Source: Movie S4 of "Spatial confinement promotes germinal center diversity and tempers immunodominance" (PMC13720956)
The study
The authors immunize mice and examine germinal centers (GCs), clusters of motile, proliferating B cells in lymph node follicles. They perturb the Gα13 signalling pathway, previously implicated in positioning GC B cells, and ask how this affects B cell behaviour and the antibody response.

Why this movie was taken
It is one of three movies of the Gα13-deleted condition (Gna13 fl/fl Cre-ERT2 S1pr2 Rosa26 Ai14/+), to compare with Gna13 fl/+ controls. Tamoxifen on days 15 and 17 after NP-KLH immunization deletes Gna13 and switches on tdTomato (Ai14, orange) in GC B cells; an explanted popliteal lymph node is imaged live by multiphoton microscopy on day 19. Tight clusters of orange cells are identified as GCs. Green is second harmonic signal. Gray spheres mark cells tracked outside or near GC borders, with trailing lines for the past 350 s; low-displacement cells were not tracked. Yellow marks tracks the authors singled out. Single view, 65 µm stack, every 38 s for about 45 min; clock in min:sec. Scale bar 50 µm.

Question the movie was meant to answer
How do labelled B cells outside or near the GCs move over time, and where do they go relative to the GCs?

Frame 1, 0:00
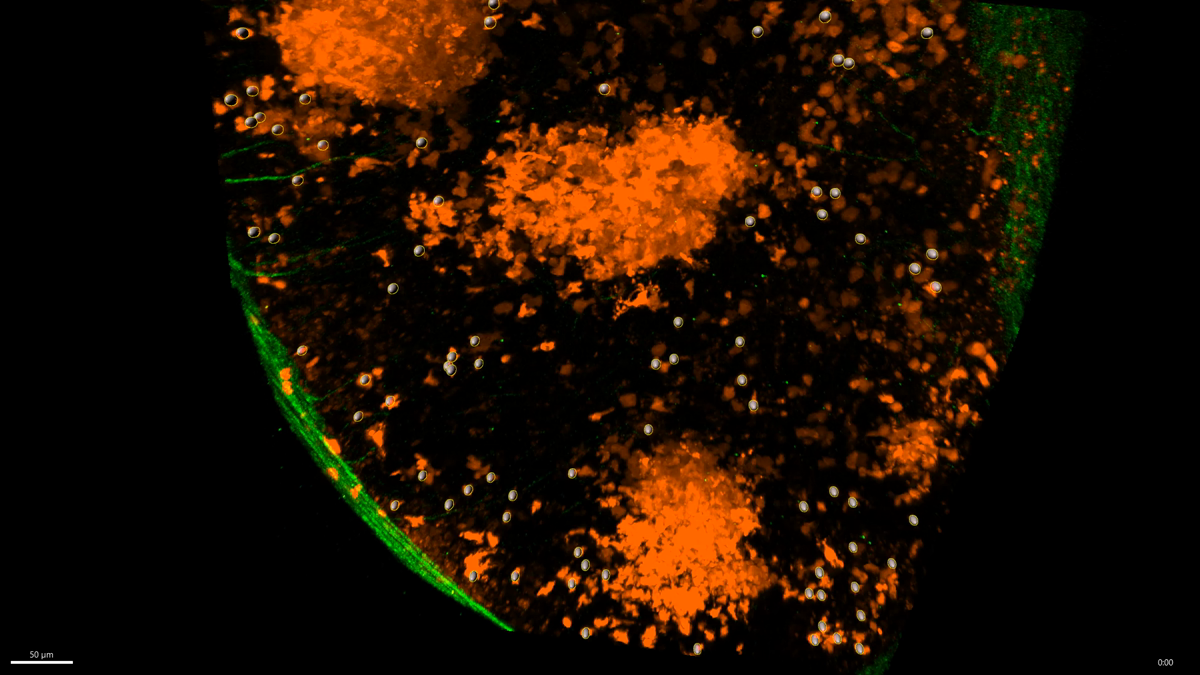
This lymph node contains several germinal centers, where B cells divide, mutate their antibody genes and compete for antigen and T cell help. GC B cells crawl constantly, yet normally stay clustered. Earlier work explains part of this: S1P is low in the GC and higher around it, and S1PR2 signals through Gα13 and Rho to restrain migration at the edge, while chemokines such as CXCL13 attract the cells into the follicle. Here Gna13 has been deleted in GC B cells, so the movie asks whether cells lacking that restraint wander, leave, or still enter GCs.

Two to four days after tamoxifen, the GCs have not dissolved: three large, dense clusters of tdTomato⁺ cells remain, one cut off by the field edge, plus a smaller one toward the side. Many labelled cells also lie singly or in small groups between clusters and along the collagen-rich capsule, which gives the second harmonic signal. This fits weakened confinement, but exported memory cells or plasmablasts, or labelled T follicular helper cells, could contribute, and only the control can show whether the scatter is excessive. The branched labelled cell beside the central GC is possibly a macrophage that ate labelled B cells. Tracked cells have no trails yet, so direction is unknown.

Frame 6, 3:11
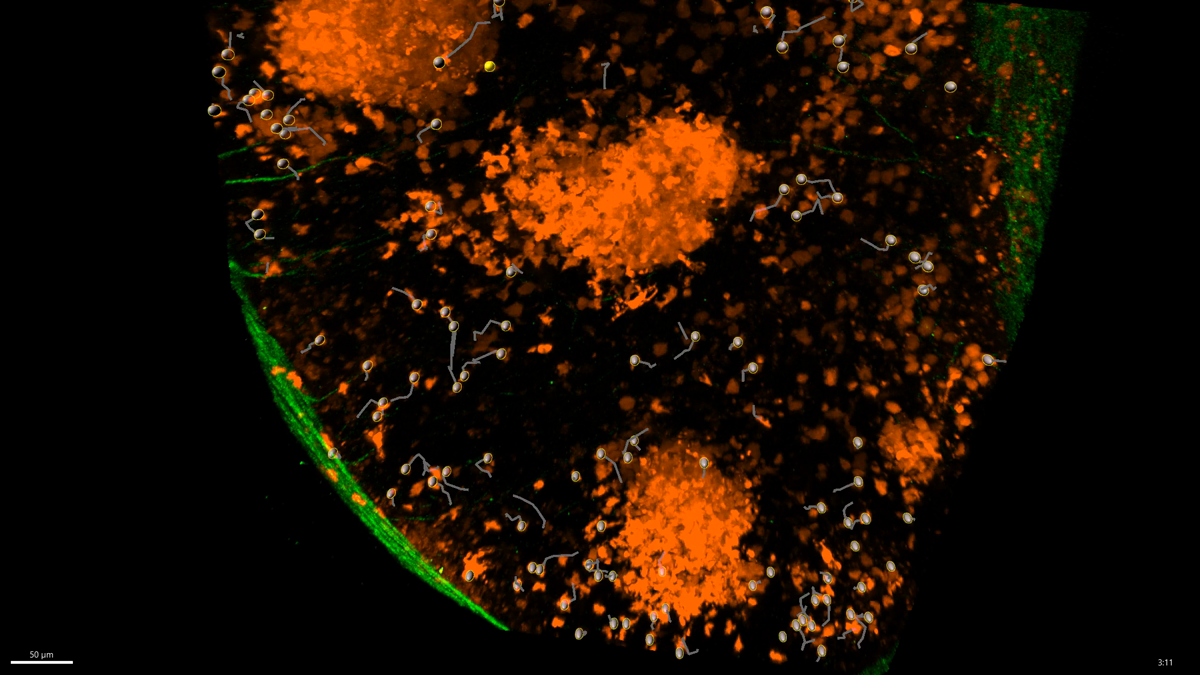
The labelled cells around the GCs are crawling actively, with no shared direction yet. In just over three minutes many cover about 10-40 µm along bent paths, roughly 3-13 µm/min, which fits the actin-driven migration known for lymphocytes; because slow cells were not tracked, this overstates the average. Between the clusters, close neighbours head opposite ways along nearly the same line, so this is not tissue drift.

Traffic near the GCs runs both ways. One fast cell crosses the border of the uppermost GC and now overlies it, while the first highlighted cell is picked up on that same flank, within about 10 µm of the border and on the side facing the central GC. Another cell moves outward from beside the lowest GC, and others turn at its edge. A projected 65 µm stack cannot show whether overlap means entry or passage above or below, or whether the highlighted cell came from inside. These cells probably still sense attractants such as CXCL13, since Gα13 loss should remove restraint, not motility.

The dense clusters keep their outlines, so wandering has not visibly dispersed them. The branched cell stays put, supporting the macrophage reading.

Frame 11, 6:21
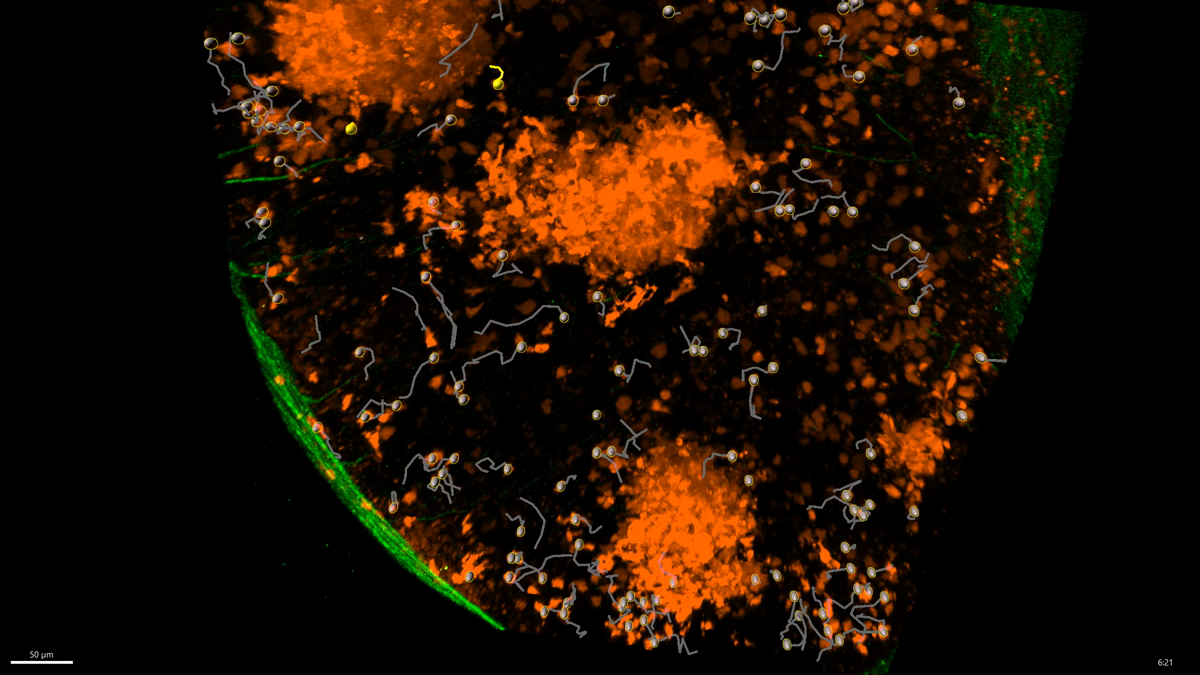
The labelled cells between GCs are exploring rather than migrating as a group: fast runs alternate with turns and pauses. Near the capsule-facing side of the central GC, one cell runs about 50 µm in three minutes toward the tissue beneath that GC, while a neighbour climbs about 45 µm toward the loose cell group at its flank, and another nearly stalls after a fast run. Around the lowest GC, tracks are mostly short and tangled. This fits a persistent random walk, probably shaped by stromal networks and local chemokines.

Two highlighted cells are now followed just outside the uppermost GC. One curls away from within about 10 µm of its flank into the gap toward the central GC; the other, first tracked 10-20 µm beyond its lower edge, hardly moves. Both could be recent leavers of that GC, as weakened confinement would allow, but neither was seen inside it. The cell that crossed into the same GC's outline earlier lingers there before its track ends, which slightly favours entry over passage above or below. The GCs stay dense, so neither net loss nor net recruitment is evident yet.

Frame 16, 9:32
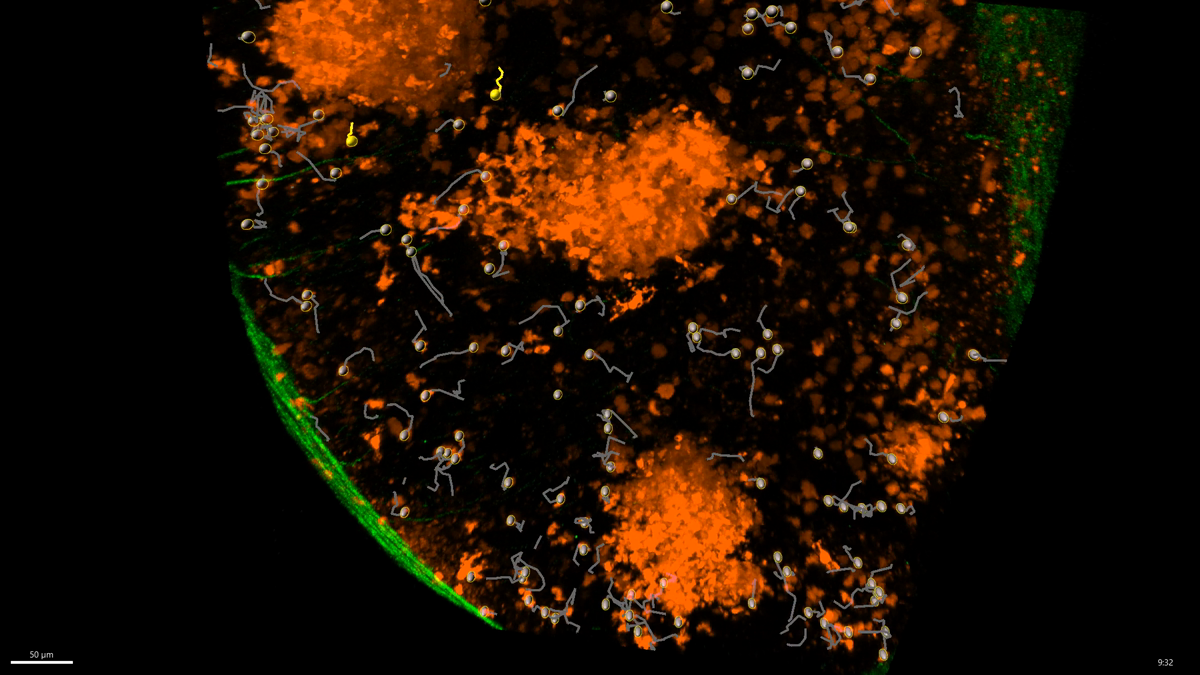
The central GC now appears to draw in labelled cells: three approach it, though nearby cells still wander. One crosses from the loose group at its flank to the edge of the dense mass, covering about 45 µm in three minutes, then slows on arrival. On the opposite flank another edges onto the border, and two cells keep climbing along almost the same path toward the loose group, now more slowly. The shared path suggests a common stromal track, and slowing at the edge could reflect crowding or local attractants, with CXCL13 a candidate; both are guesses. The loose group now looks more continuous with the GC, though a small shift in depth could do this.

Traffic is not one-way. From the cells beside the uppermost GC, one runs outward and then stalls, and both highlighted cells creep about 10 µm away from that GC into the gap. Loss of Gα13 therefore has not abolished approach to a GC, but a net direction is still unproven.

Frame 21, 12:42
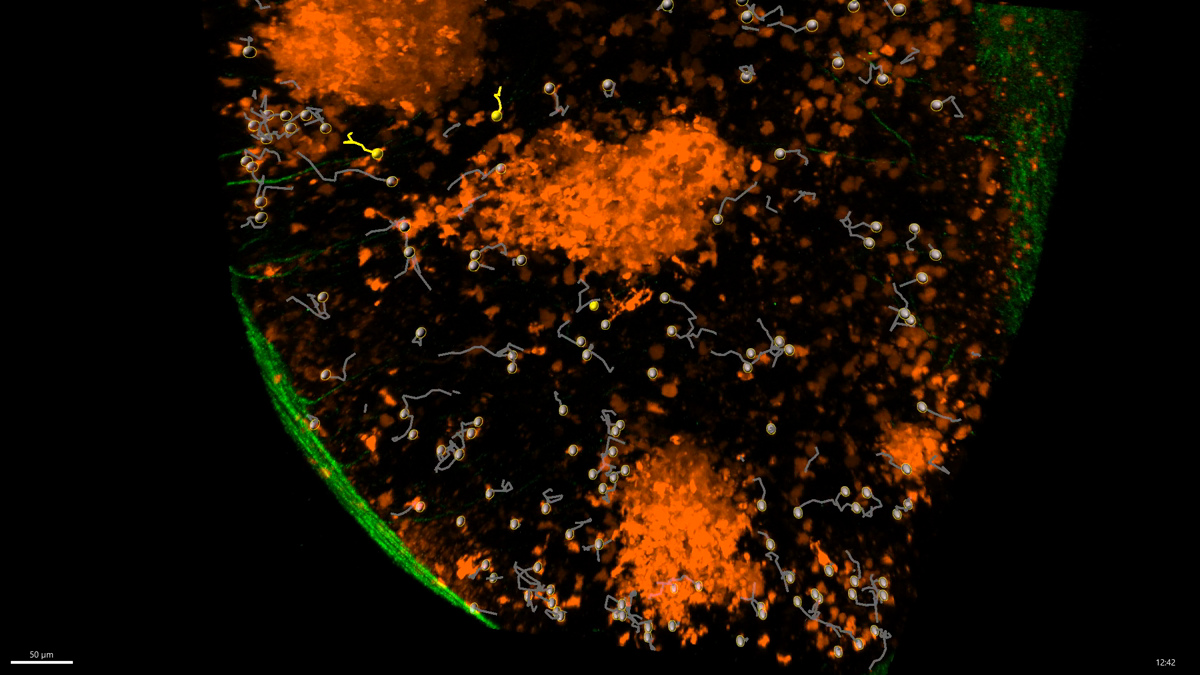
The gap between the two upper GCs now carries traffic from one toward the other. A cell that had stalled outside the uppermost GC resumes and runs almost 50 µm toward the loose group on the central GC's flank. One highlighted cell pauses, then turns the same way for about 20 µm, and the other continues slowly toward the central GC. None has arrived, so exchange between GCs is only possible, and since cells leaving one GC here must approach the other, attraction is unproven.

At the central GC's far flank, one cell slides about 20 µm over the border while another closes in, whereas cells along its lower edge skirt it without entering. Of the pair on the shared path, the leader reaches the edge of the loose group and the follower's track ends about 20 µm short of it. Behind them a third cell climbs about 25 µm onto the same path, which strengthens the idea of a common stromal track, though a shared attractant could also line cells up. A newly tracked highlighted cell appears beside the branched cell, about 30 µm outside the central GC and still without a trail. The GCs remain dense.

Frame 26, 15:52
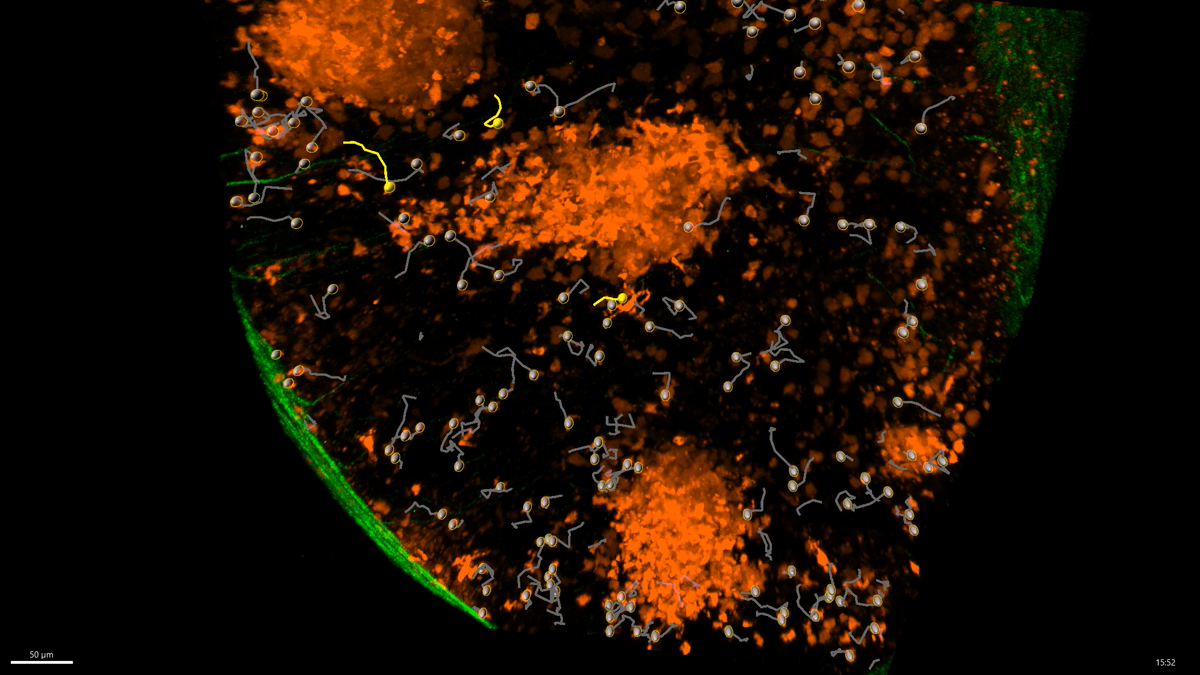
The approach to the central GC continues, while most other labelled cells keep exploring. On its far flank, the cell that slid over the border moves about 25 µm deeper into the outline of the dense mass. Continued inward movement makes entry somewhat likelier, though the projection still allows passage above or below.

In the gap between the upper GCs, one cell runs steadily for about 45 µm at 10-15 µm/min toward the central GC's near border. A highlighted cell turns more directly toward the loose group and covers about 25 µm. The earlier fast runner slows short of the dense mass, and the other highlighted cell hooks back on itself near the edge. Weak or patchy attractant cues could produce such mixed behaviour, as could random turning.

The third highlighted cell, after a brief pause, moves about 20 µm onto the branched cell, probably touching it; whether it pauses there or goes on to the GC is open. Cells along the GC's lower edge still skirt it, and the dense clusters persist.

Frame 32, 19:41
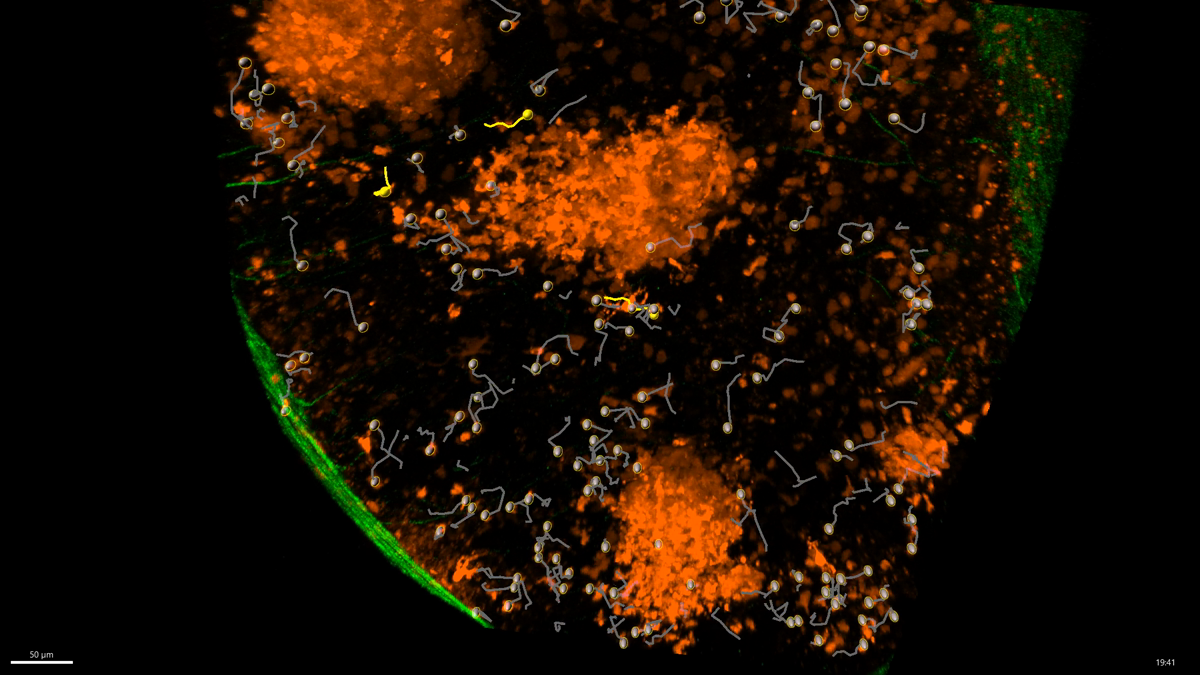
The third highlighted cell stays with the branched cell instead of turning into the central GC. It pauses there for about two minutes, slides about 15 µm to the far side, then nearly stops again. Several other tracked cells crowd the same spot. If the branched cell is a macrophage or stromal cell, brief adhesion or local cues could hold them, but overlap in depth or chance crowding could look the same.

Around the central GC, approach does not guarantee entry. One highlighted cell travels about 25 µm along its upper border without crossing, the other stalls just short of the loose group, and the steady runner's track ends near the border, so its fate is unknown. In contrast, the cell already overlying the dense mass moves about 35 µm further within the outline, making entry likelier still.

Elsewhere, one cell heads about 35 µm toward the lowest GC while others wander near the capsule. The GCs persist, with no obvious net exchange.

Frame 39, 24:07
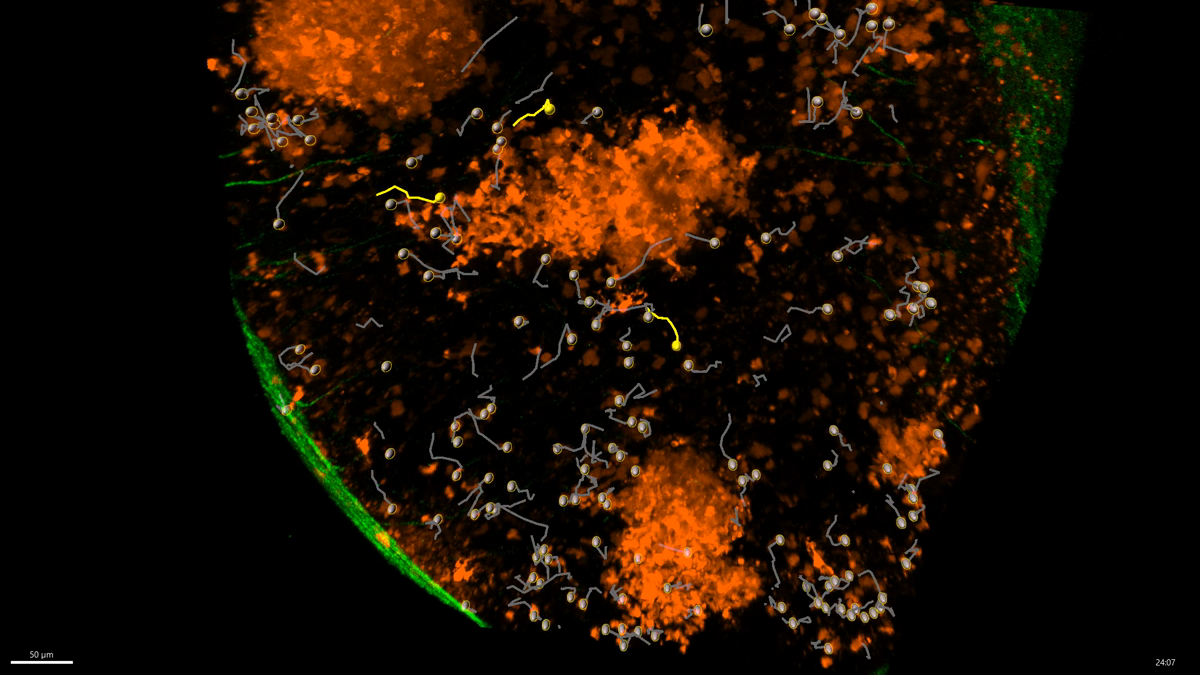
Labelled cells now leave the central GC's outline as well as approach it. The cell I judged likely to have entered runs on for about 45 µm at roughly 10 µm/min, comes out at the lower border and stalls beside the branched cell. That corrects the earlier reading: it either crossed and exited the GC or passed above or below it, and it was not retained. Two others move outward about 25-35 µm, one from the near side toward the gap, one from the far flank. Weak retention without Gα13 would explain this, but so would depth overlap, and controls are needed.

One highlighted cell goes the opposite way, crawling steadily about 45 µm to the edge of the loose group, so cues or chance still bring cells in. The highlighted cell above the GC only skirts it. The third leaves the branched cell and heads about 33 µm toward the tissue above the lowest GC, so that association was transient. The GCs remain dense.

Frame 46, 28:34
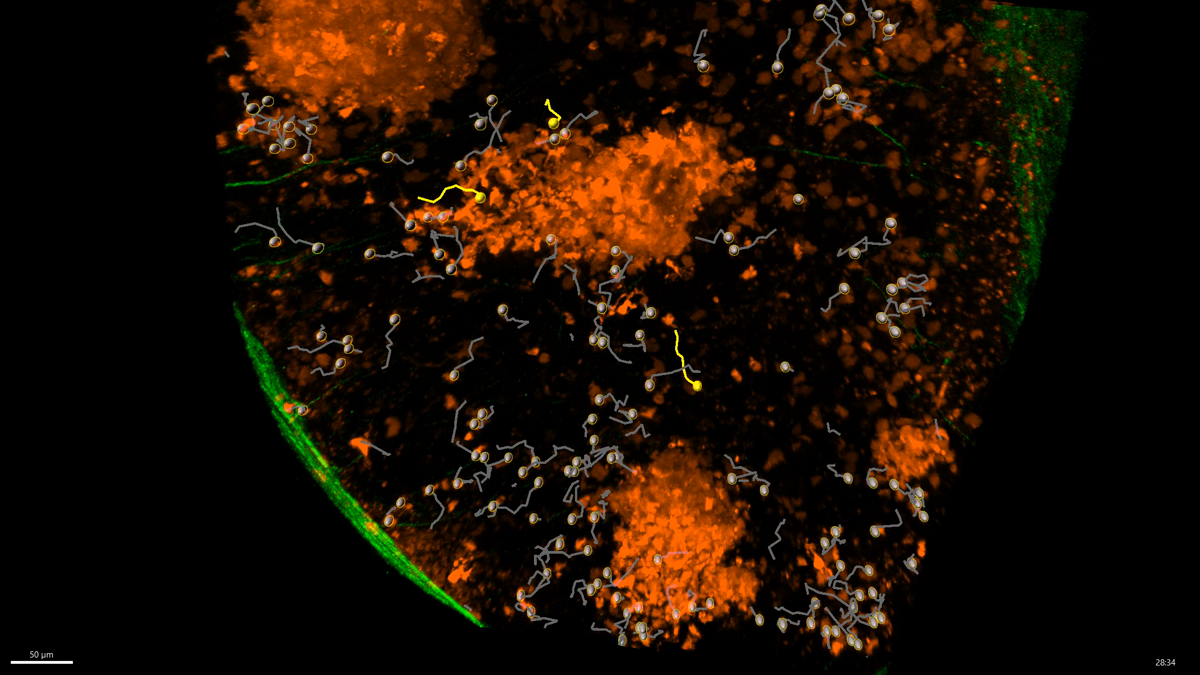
The first highlighted cell to reach another GC now appears to join the central one. It crawls about 33 µm from the edge of the loose group to overlie the packed cells on that flank, about 7 µm/min. Since it was first tracked beside the uppermost GC, it has covered almost 120 µm net in about 24 minutes, so a Gα13-deleted cell has bridged the space between two GCs. Depth overlap remains possible, its origin inside the first GC was not seen, and the earlier cell that passed through shows that arrival need not mean retention. The second highlighted cell creeps only about 12 µm, yet toward the upper border, where a neighbour arrives after about 30 µm. At the lower border, tracked cells turn upward from around the branched cell to the GC edge.

The third highlighted cell goes the opposite way, toward the lowest GC and about 50 µm short of it. Having left the vicinity of one GC, it could be attracted to another or simply be moving persistently. Another cell retreats about 28 µm from the loose group, so traffic stays two-way. Without Gα13 these cells probably still respond to follicular attractants, though controls must test that.

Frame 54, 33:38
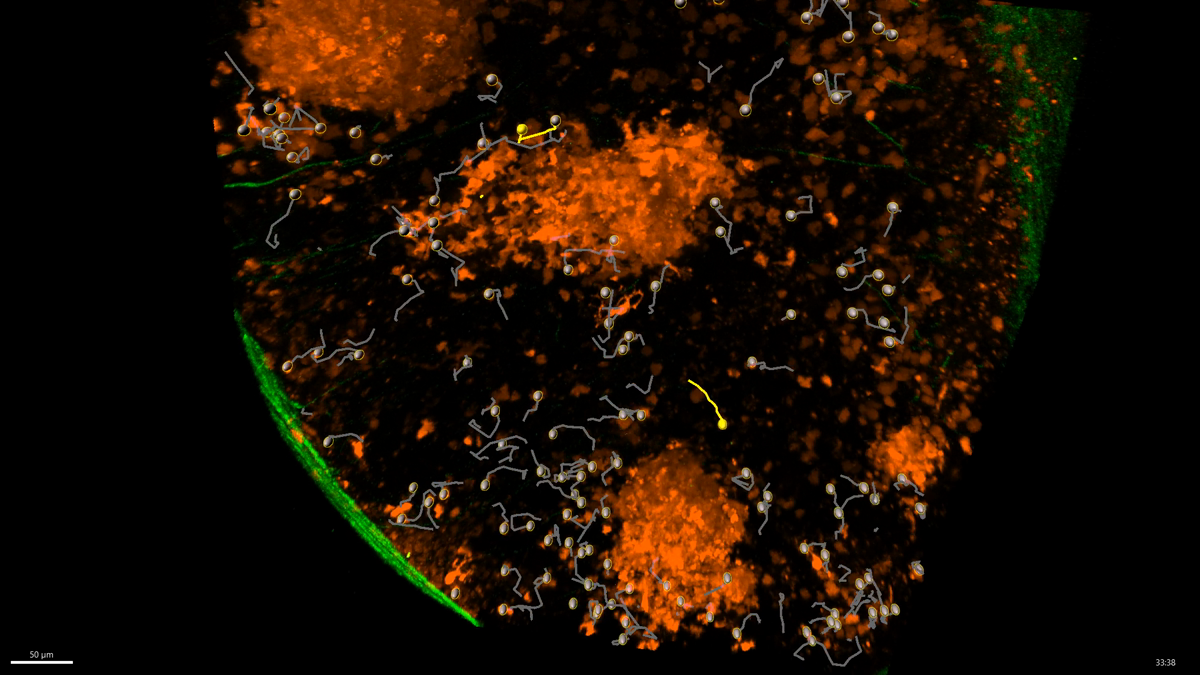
The central GC receives cells but also channels traffic around its margin. The highlighted cell that reached its loose flank is no longer followed: its track stops just after it overlies the packed cells. That fits entry into a mass where similarly labelled neighbours cannot be told apart, but the endpoint proves neither entry nor retention.

The second highlighted cell first lingers, then slides about 28 µm along the upper border toward the loose group, and neighbours' trails follow the same margin. Stromal fibres, packing of GC cells or an attractant field could guide such skirting. On the lower border, tracked cells also move mainly sideways, while others keep looping around the branched cell.

The third highlighted cell persists toward the lowest GC, covering about 38 µm at 7-8 µm/min before slowing in the last minute. Its path is oblique, so it closes only part of that distance and is still about 40 µm outside. Attraction is therefore possible, but a persistent random walk would look the same. The dense GCs remain intact.

